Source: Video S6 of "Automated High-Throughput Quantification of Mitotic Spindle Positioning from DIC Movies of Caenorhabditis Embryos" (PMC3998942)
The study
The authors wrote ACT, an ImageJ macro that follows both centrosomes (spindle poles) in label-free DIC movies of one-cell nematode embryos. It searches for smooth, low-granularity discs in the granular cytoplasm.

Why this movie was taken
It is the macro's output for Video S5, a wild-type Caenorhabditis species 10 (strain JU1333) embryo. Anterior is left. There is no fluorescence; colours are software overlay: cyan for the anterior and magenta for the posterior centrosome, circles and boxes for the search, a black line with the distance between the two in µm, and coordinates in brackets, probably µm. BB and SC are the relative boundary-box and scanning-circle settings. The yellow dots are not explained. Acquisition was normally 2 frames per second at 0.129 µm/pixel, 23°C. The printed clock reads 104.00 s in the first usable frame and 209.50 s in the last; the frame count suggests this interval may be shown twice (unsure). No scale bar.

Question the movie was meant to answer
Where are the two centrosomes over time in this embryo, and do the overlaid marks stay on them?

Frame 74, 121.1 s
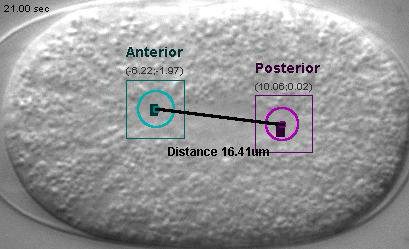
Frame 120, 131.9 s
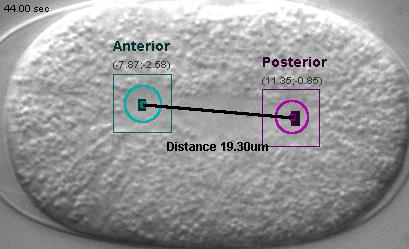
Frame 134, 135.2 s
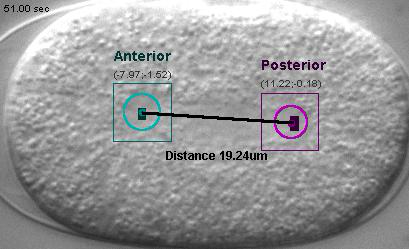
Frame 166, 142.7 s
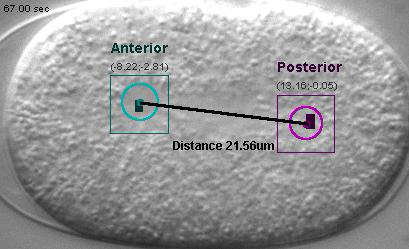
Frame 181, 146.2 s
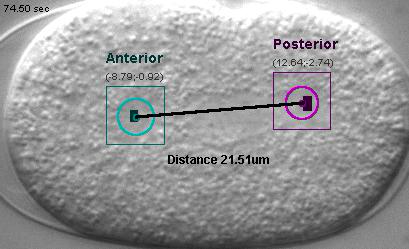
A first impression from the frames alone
The spindle midpoint lies toward the future notched side throughout the period before the notch appears. In all 16 labelled coordinate pairs on the sheets from 3.5 to 74.5 s, the mean of the two sideways coordinates is on the notched side of zero: negligible at 3.5 s (0.06 µm), but about 1.7 µm at 44 s and 1.8 µm at 68–74.5 s. The distinct notch forms just after this, by 75–79 s, while the opposite cortex indents only from about 105–112 s. It is known that spindle and astral signals act on nearby cortex, so an off-centre spindle could start the furrow earlier on the closer side. This is inference from one embryo; the zero line is only approximately the cell axis, and a faint dent was noted already near 67 s.

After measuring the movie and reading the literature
Off-centre spindle does not clearly pick first furrow
In one dividing worm egg the spindle swings twice towards the side that dents in first, but a gap under the shell is already visible there about 30 seconds before the clear notch, and an egg of a related species furrows one-sidedly with a nearly centred spindle.

The tests that would settle this (many embryos of one species, moving the spindle, a myosin marker) cannot be run on these movies. There is one sp. 10 embryo.

One-cell nematode embryos rock their spindle sideways in anaphase and then furrow, often with one edge leading. The first reader saw that the spindle midpoint lay on the side that later notched first, and suggested that proximity starts the furrow.

I fitted the overlay circles and matched the movie to raw S5. With the printed zero, the midpoint is central at 0-10 s and 25-33 s and reaches 1.6 µm at 40-50 s and 1.75 µm at 66-75 s; the mean over 0-75 s is 0.65 µm and 49% of frames exceed 0.5 µm. At 29 s it is slightly on the far side. The zero is a hand-crop centre. Against my narrowing, taking the cell centre once the pocket is open raises the mean to 1.35 µm and puts every midpoint on the notched side. So two swings are robust; 'throughout' is undecided. A raw-image measure follows the overlay moderately (r=0.73) and gives smaller offsets.

The claimed order weakens. Raw frames show a fluid pocket at the future furrow site, faint from about 20-25 s and clear by 44.5 s, as the older pseudocleavage gap fades. The notch at 75-79 s deepens it. The opposite cortex is flat at 92.5 s and opening at 104.5 s. Whether the early pocket is furrowing or displaced fluid is untested.

Of two other testable embryos, neither clearly repeats the link. C. briggsae furrows strongly from the lower side at about 590 s with its spindle centred, or up to 0.3 µm to the other side, by the cell outline; by its crop centre it leans slightly to the notched side. N2 indents on both sides within about 6-12 s, with a near-centred spindle before, which proximity would also predict. The klp-7 movie ends too early.

The source paper displays the coordinates; nothing I read or viewed (Figures 1, 4, Table S1) mentions furrow side. Published work says C. elegans zygotes furrow unilaterally without a sideways off-centred spindle (PMC10709429), through spindle-independent signals (PMC12013513).

I conclude: observation partly right; cause not supported; most likely ordinary unilateral furrowing coinciding with swings. A spindle contribution in this embryo is not excluded. The one lead is that the side with a lasting pseudocleavage gap led in 2 of 2 one-sided embryos, noticed post hoc.

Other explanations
(1) The off-centre spindle starts the furrow on the closer side (first reader), about 17%. Count: 1 of 2 one-sided embryos agrees clearly (sp. 10); C. briggsae is centred within error; N2 is compatible. For: off-centre spindles induce one-sided furrows in other cells (PMC10709429). Against: the pocket precedes the first large swing; strong one-sidedness in C. briggsae with a nearly centred spindle.
(2) A lasting pseudocleavage gap favours the leading side, about 15%. Count: 2 of 2 one-sided embryos. For: sp. 10 upper gap persists until about 30-40 s, and faint grey already spreads over columns 245-290 before t=0; C. briggsae's early cleft and gap are on the lower side, which leads. Against: post hoc; sp. 10 has an early cleft on the lower side too; the main upper gap (columns 200-240) is separate from the later pocket (265-310); upper side saturated.
(3) Mostly a zero-line or tracker artefact, about 5%. For: crop-centre zero; raw band 0.43 um lower. Against: swings of 1.6-1.75 um exceed this and the paper's 0.6 um manual RMSD.

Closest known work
Nearest: PMC10709429 (passages opened): transverse off-centring of the spindle induces one-sided furrowing in some cells, but C. elegans zygotes furrow unilaterally while lacking an off-centred spindle. Same leading/lagging edges; no per-embryo swing bias, no sp. 10.
PMC12013513 (passages opened): unilateral closure is under incompletely understood spindle-independent signals, with curvature, flow and anillin feedback; C. elegans only.
PMC5794175 (passages opened): transverse oscillations in 42 nematode species, including C. doughertyi JU1333 (same strain number); the passages read do not relate them to the first-furrowing side.
PMC4831882: not in the open collection. Maddox 2007: only as cited.
Left as new: one sp. 10 embryo whose swings precede deepening on the same side, with no demonstrated cause.

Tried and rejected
Offset from 16 printed labels only (missed the 29 s excursion). Zero at exactly image centre 124.5 px (labels imply about 122.6; adds about 0.25 um). Full outline segmentation of the upper cortex was not attempted because DIC saturates; furrow-column profiles, close-ups and kymographs leave the upper cortex uncertain by about 5-10 px. Low-granularity band: only moderate agreement with the tracker, so the same band in N2 and C. briggsae carries a similar possible error (in C. briggsae the S8 overlay gives 162-164 px, in agreement). S3 (klp-7) ends before furrowing.

